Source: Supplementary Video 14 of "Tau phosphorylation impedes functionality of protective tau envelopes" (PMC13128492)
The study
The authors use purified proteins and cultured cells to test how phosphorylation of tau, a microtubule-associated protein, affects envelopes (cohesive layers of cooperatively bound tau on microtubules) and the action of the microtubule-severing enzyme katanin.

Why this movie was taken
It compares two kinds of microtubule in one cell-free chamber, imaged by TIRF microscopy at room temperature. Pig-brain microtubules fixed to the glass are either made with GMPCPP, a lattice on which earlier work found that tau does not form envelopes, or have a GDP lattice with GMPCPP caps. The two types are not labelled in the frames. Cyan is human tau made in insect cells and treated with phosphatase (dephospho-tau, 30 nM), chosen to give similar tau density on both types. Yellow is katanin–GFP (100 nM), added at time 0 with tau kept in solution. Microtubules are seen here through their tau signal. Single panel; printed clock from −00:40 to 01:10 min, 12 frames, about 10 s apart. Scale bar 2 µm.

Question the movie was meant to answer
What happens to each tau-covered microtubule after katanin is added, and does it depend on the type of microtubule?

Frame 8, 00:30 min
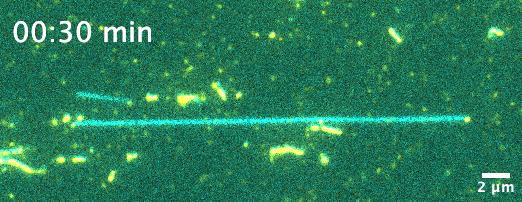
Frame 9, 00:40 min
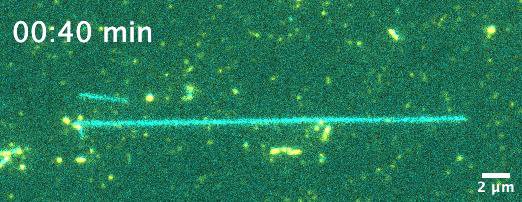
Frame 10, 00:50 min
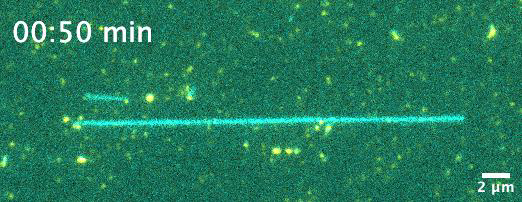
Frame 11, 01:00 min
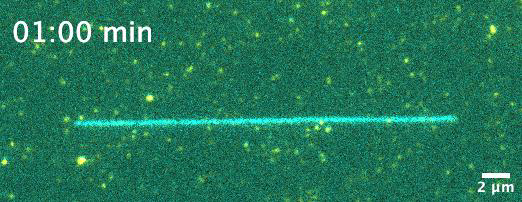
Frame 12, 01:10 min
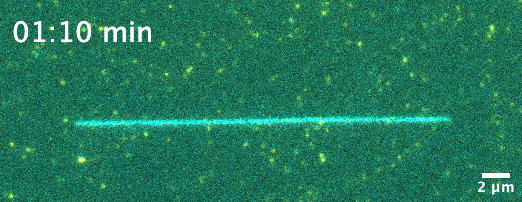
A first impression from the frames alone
Protected microtubule erodes slowly from one end after a pause, while the other end hardly moves. Seen: the far end stays at the old katanin border until about 00:40, after its katanin-coated flank and last remnant are gone. It then recedes slightly, and by about 0.5 µm in each of the last two intervals. The near end stays almost in place between 01:00 and 01:10. No katanin accumulates at the receding tip. Known: uncapped GDP lattice is unstable and normally depolymerises within seconds, and the two ends differ. Inference: the tau layer may act as a brake or substitute cap that delays and slows loss, with an end difference set by polarity, leftover cap lattice or glass attachment. Blocking severing alone would not explain slow loss of an uncapped GDP end.

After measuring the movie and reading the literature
Tau-coated microtubule shortens from one end after uncapping
After the severing enzyme katanin removed the end cap of one tau-coated microtubule, that end held for 10 to 20 seconds and then shortened by about half a micrometre every ten seconds; whether tau slows this loss was not tested, and the paper already says that uncapped microtubules fall apart.

The tests that would show a tau brake, the same uncapped microtubule without tau and in taxol-free buffer, are not in these movies. What follows is a confirmed observation with an untested cause.

Seen: after katanin removed the far GMPCPP cap of the long microtubule (border signal 78 at 00:30, at background by 00:40-00:50), the tau edge stayed within about 0.1 µm of the old border until 00:50. It then moved in by 0.59 and 0.54 µm in two 10 s intervals, about 3.4 µm/min, at every edge threshold tried. Specks on the glass moved 0.33 px or less and total length fell, so this is shortening. The vacated strip bound no katanin although the cap had, so the lattice probably went too; tubulin was not imaged.

The ordinary explanation suffices: a GDP lattice without its cap falls apart. The authors say so, and for that reason turned to taxol microtubules. Extended Data Fig. 8a shows this microtubule to 1:00, and the density plots in Fig. 5b,c end at 50 s. The rate and delay were not found in the parts examined.

Is tau a brake? Earlier work reports that tau patches slow shrinkage (PMC9589210, 7.55 µm/min at 37 °C). But room temperature, or taxol from the default buffer, could also slow this end. Full taxol stabilisation does not fit, because taxol microtubules lose at most about 0.25 µm/min with more katanin. Katanin pulling off tubulin is too slow by published rates.

The counts are mixed. Of three tau-coated GDP stretches seen losing length, two had a slow phase: this microtubule, and a freed fragment. Two showed large loss or disappearance within one interval: the same fragment, gone at 01:00 after 4.0, 3.6 and 3.2 µm, and the phospho-tau microtubule of Video 13, which lost at least 2.6 µm. The fragment may have detached. A phospho/dephospho difference therefore rests on one microtubule each.

The end difference is weak. The near end kept katanin-bright remnants until 00:50, leaving one clean interval. It was also speeding up slightly at the end, so staggered cap loss explains it without polarity. In PMC9589210 the two ends shrink at nearly equal rates.

In sum: the observation is real for one end; the process is in the paper; the rate and pause are small additions; the braking idea is plausible and untested.

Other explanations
1. Slow rate set by room temperature or partial taxol, tau unnecessary (about 35%). For: room temperature and default taxol buffer. Against full taxol stabilisation: taxol microtubules under tau lose at most about 0.25 µm/min even with 500 nM katanin, and the authors say uncapped GDP microtubules disassemble quickly. Not separable from a tau brake here.
2. Katanin pulls tubulin from the end (about 8%). For: known activity (PMC6618852); the paper shows boundary loss under katanin (Fig. 5d, Extended Data Fig. 9a). Against: published 2.2 nm/s (0.13 µm/min, taxol microtubules), about 25-fold slower; no katanin seen at the tip, though brief binding would be missed at 10 s.
3. Tau layer retreats and leaves lattice (about 4%). Against: vacated strip binds no katanin. Needs tubulin label.
4. Tip lifts from the TIRF field (about 3%). For: the edge widens from 1.1 to 4.7 px; a tapering tip would too. Against: steady inward steps at every threshold.
5. Drift or sliding: excluded.
6. End difference from staggered cap loss, not polarity: not excluded, and preferred. The near end cleared later; the far end also moved only about 0.1 µm in the interval before it sped up, and the near end was moving faster at the last frame.

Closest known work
Nearest: PMC9589210 (passages read). Same: shrinkage of tau-bound GDP microtubules slowed by tau patches, in vitro. Differs: 37 °C, free tubulin and GTP, spontaneous catastrophe; plus (7.55) and minus (7.12 µm/min) ends nearly equal, which gives no support to a polarity explanation here. 
PMC6618852 (passages read): katanin removes tubulin from ends of taxol microtubules at 2.2 nm/s; no tau, much slower.
PMC13128492 (source paper, passages and figures): GDP microtubules disassemble after cap loss. 
Left as new: only a rate for one end, a 10-20 s delay, and a two-microtubule contrast with Video 13. The founding papers on tau islands and envelopes were not found by search and not read.

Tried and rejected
Drift and sliding: rejected. Choice of edge threshold: does not change the far-end result. Hidden katanin or tau pile-up at the tip: none. True end asymmetry: not established; near-end fit at 00:50 is poor (±1.2 px) and high thresholds there jump to 82-83 px because of the remnant. Freed fragment re-found elsewhere at 01:00 or 01:10: no. The lost Video 13 piece as a detached rod nearby: none seen in the checked strip beside the old path; it could have left the field. Video 13 left end: no usable trend (17.8-20.7 px, ±1.0-1.6). Fits before 00:30 mix cap and GDP signal. Video 16 left-end fits are noisy (115-124 px) and its slope is not relied on.

